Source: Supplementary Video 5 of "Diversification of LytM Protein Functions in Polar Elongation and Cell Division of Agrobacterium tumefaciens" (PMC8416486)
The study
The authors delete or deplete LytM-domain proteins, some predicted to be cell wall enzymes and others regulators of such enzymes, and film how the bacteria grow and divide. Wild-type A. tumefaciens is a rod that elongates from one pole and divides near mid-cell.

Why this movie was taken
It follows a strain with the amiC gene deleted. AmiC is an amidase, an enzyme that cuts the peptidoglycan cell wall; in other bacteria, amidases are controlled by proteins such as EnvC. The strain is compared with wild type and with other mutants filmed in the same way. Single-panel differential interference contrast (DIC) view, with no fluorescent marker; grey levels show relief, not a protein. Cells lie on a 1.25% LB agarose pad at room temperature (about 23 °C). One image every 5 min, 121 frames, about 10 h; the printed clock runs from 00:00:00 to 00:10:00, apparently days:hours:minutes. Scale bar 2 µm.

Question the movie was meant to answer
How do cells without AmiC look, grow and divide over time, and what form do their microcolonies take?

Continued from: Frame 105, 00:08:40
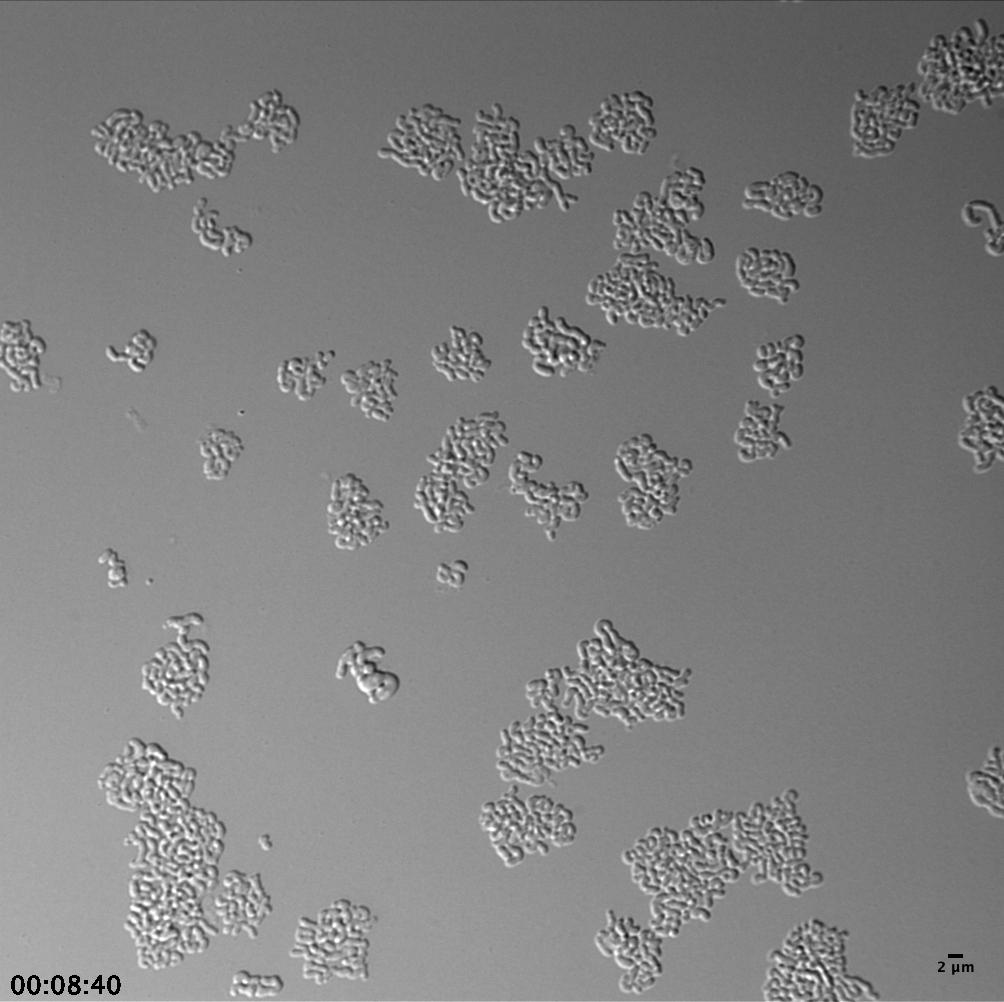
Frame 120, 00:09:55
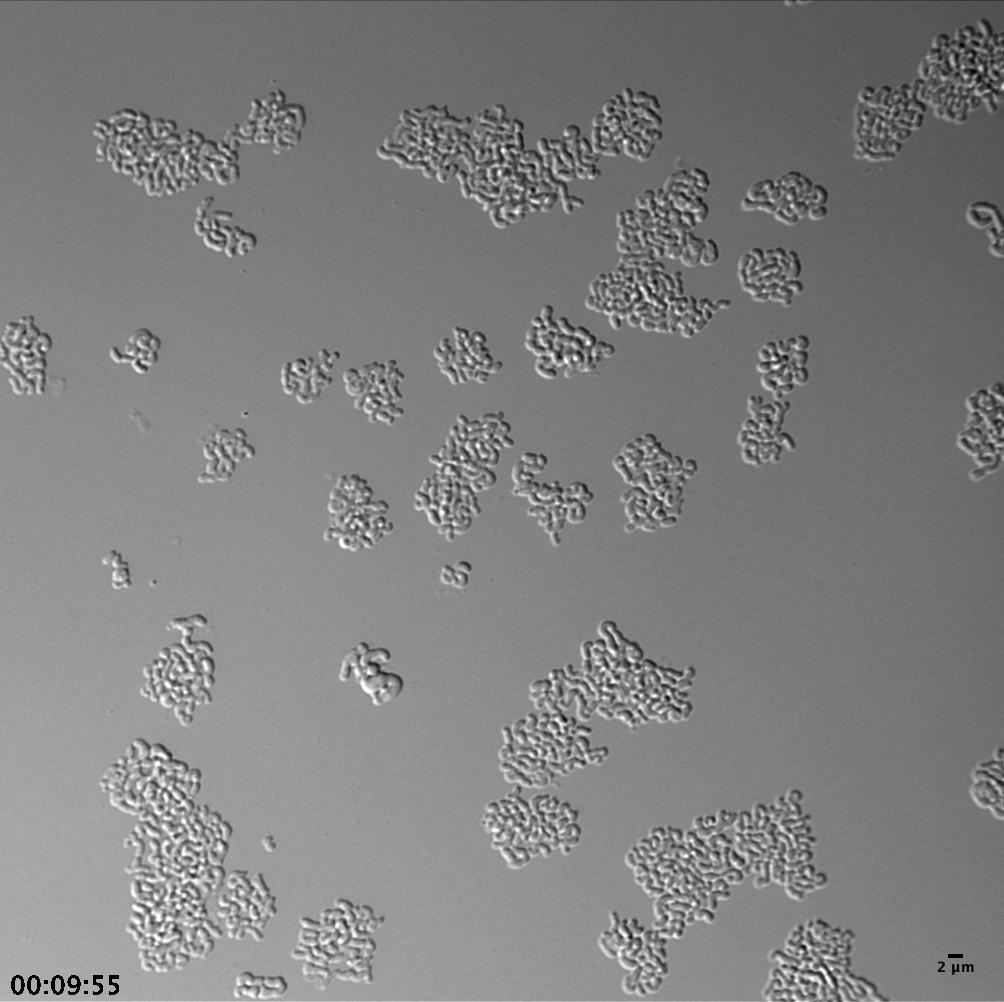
Expansion slows markedly: the covered area rises by only about 8% in these 75 min, against about a third per 75 min early on. Crowding, stacking out of plane or exhaustion of the pad could each cause this. It is probably not special to loss of AmiC, because wild-type and *envC*-mutant colonies filmed in the same way also slow late.

The growth that remains mostly fills gaps and bridges neighbouring colonies. The upper-central rosette and multi-armed cluster become one mass, which now also reaches the rosette on its far side. To its right, two large branched colonies close the narrow gap between them, and the lower-central two-part colony fills its notch. These bridges still mix lineages.

I see no abrupt new lysis. One lobe on the flank of the upper-central rosette fades gradually, which could be slow lysis or a cell leaving the focal plane. The faint remnants beside the small group left of centre date from the daughter lost at 04:25; its surviving neighbours have kept adding lobes. The swollen-cell group now gains only a few per cent, and the four-lobed group no longer enlarges.

The colonies end as compact, knobbly, irregular masses. This fits cells that elongate and constrict but grow curved, and perhaps separate poorly, without AmiC. DIC cannot show the wall itself, so an uncut septum remains an inference.

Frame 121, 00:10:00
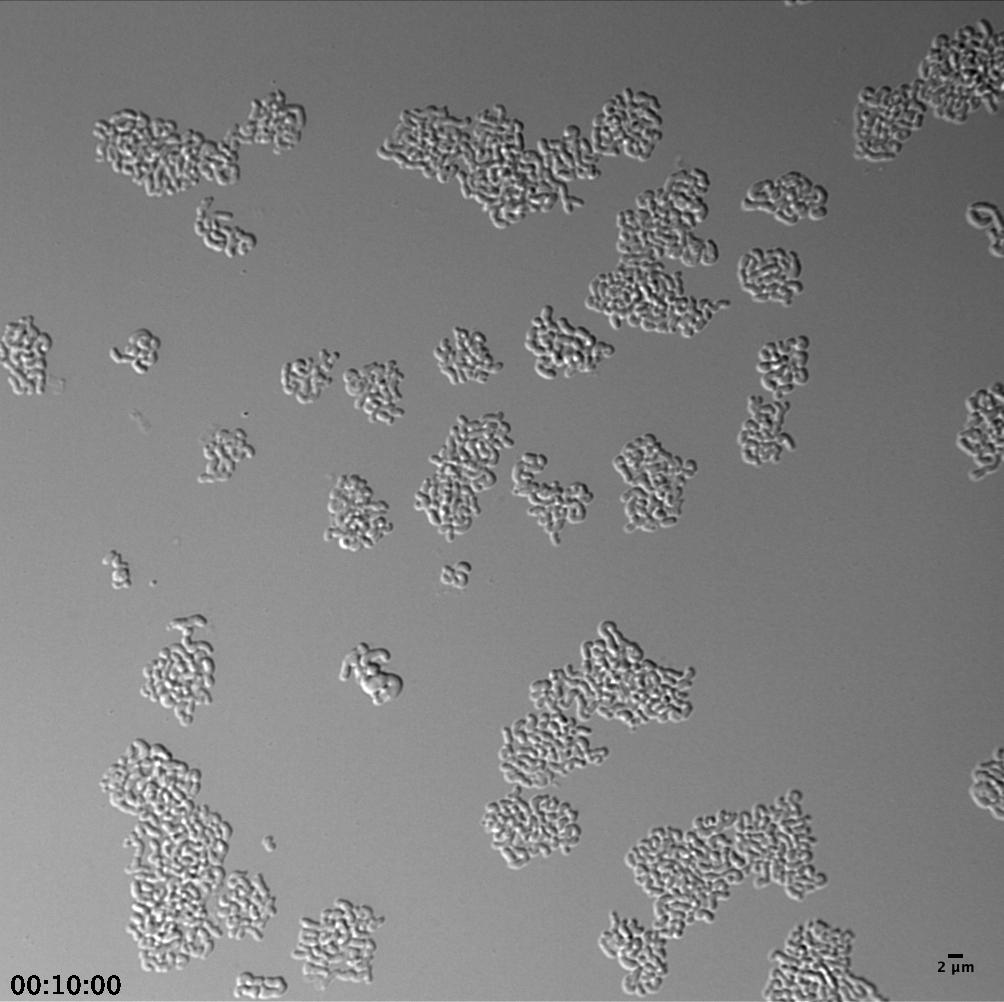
The colonies do not visibly change in this last five-minute step. That is expected: at the recent rate, the covered area would grow by well under 1% in five minutes, so this pair of frames cannot show whether growth has stopped. No lobe newly lyses and no daughter comes free. The small group left of centre keeps the faint remnants of the daughter that lysed hours earlier, while its living lobes stay sharp, so such a husk can stay in place without harming its neighbours. The swollen cell also remains intact.

The movie therefore ends with cells that can elongate and constrict without AmiC but form irregular, knobbly microcolonies of short, curved cells, not neat rows of rods. Curvature, slow or incomplete cutting of septal wall, or both could produce this. Telling them apart would need labels for membrane and new wall, to distinguish sealed but attached daughters from separated ones in contact and to locate the growth poles.

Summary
Wild-type *A. tumefaciens* elongates from one pole, divides near mid-cell and must cut septal wall to free its daughters. Without AmiC, cells keep elongating and constricting, but they are often curved and I see no clear release. At 00:00:00 the field holds short rods, bent or two-lobed cells and small clumps. By 01:15 to 02:30 isolated cells become crosses, Ts and Ys; a tracked rod constricts at its middle at about 01:45, folds there, and then grows a new arm from that point.

Single cells or lobes abruptly lose relief, probably by lysis, at about 03:05, 03:55, 04:25 and 05:25, while most groups grow. Cell-covered area doubles about every 2.7 to 3 h in the first five hours. By 06:15 groups are lobed masses, and neighbours have met, so the largest masses mix lineages. From 07:30 to 10:00 lobes fill notches and margins, expansion slows to about 8% in the last 75 min, and compact, knobbly microcolonies remain. A few doublets never grow; the group with a swollen lobe grows slowly to nearly three times its starting area, while the field gains about sevenfold.

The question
The movie answers the descriptive question clearly, but the mechanism only partly. Cells without AmiC are often curved, lobed or branched. The 00:00:00 and 02:30 frames show single cells becoming branched groups, so clumping before imaging cannot explain the form. The 06:15, 08:40 and 10:00 frames show dense, irregular microcolonies, enlarged partly by contact between neighbours.

The wild-type movie of the same study limits what this proves. Wild-type daughters also grow from the division site, pass through Y and T shapes and stay together, but they are straighter and slide into parallel rows. The mutant's distinctive features are therefore curved, short, splayed cells and lumpy colonies, not clustering itself. Poor splitting of septal wall could hold daughters at the junction, but curvature could also stop them aligning. In *Sinorhizobium meliloti*, a relative, loss of AmiC makes cells curved and prolongs division without chaining them (PMC7822825). The movie cannot show whether touching daughters share wall, or where new wall enters. Complementation is not shown here.

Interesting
1. Whole compartments empty while their neighbours survive (03:55 to 05:25). In the tracked rod's lineage, one daughter seems to empty at both ends at 04:25 and its sister lives on, whereas a lobed S-shaped cell empties entirely at 03:05. Lobes are thus sometimes sealed daughters and sometimes parts of one cell. Moderately sure; a membrane dye, with photobleaching of cytoplasmic GFP in one lobe, would test this.

2. Many new lobes emerge beside mid-length, as new poles do in wild type, so this position alone does not mean growth is misplaced. In *S. meliloti*, however, about a third of cells lacking AmiC put the growth zone at the old pole (PMC7822825). Whether that happens here is open; pulse-labelling with fluorescent D-amino acids alongside a polar growth marker and FtsZ would show it.

3. Growth and shape differ widely on one pad. Swollen lobes persist for hours without bursting. One initially large group at left enlarges by about a third in the first 2.5 h and then stalls, and a cell at the right edge extends a long, smooth arm that hooks by 07:30 and curls into a loop by 10:00. Uneven wall growth, blocked constriction or weak envelopes in LB could explain this, though pre-existing injury is possible. Low confidence in cause; a viability dye, FtsZ imaging, added calcium (which relieved the LB defects of the *S. meliloti* mutant) and complementation would help.

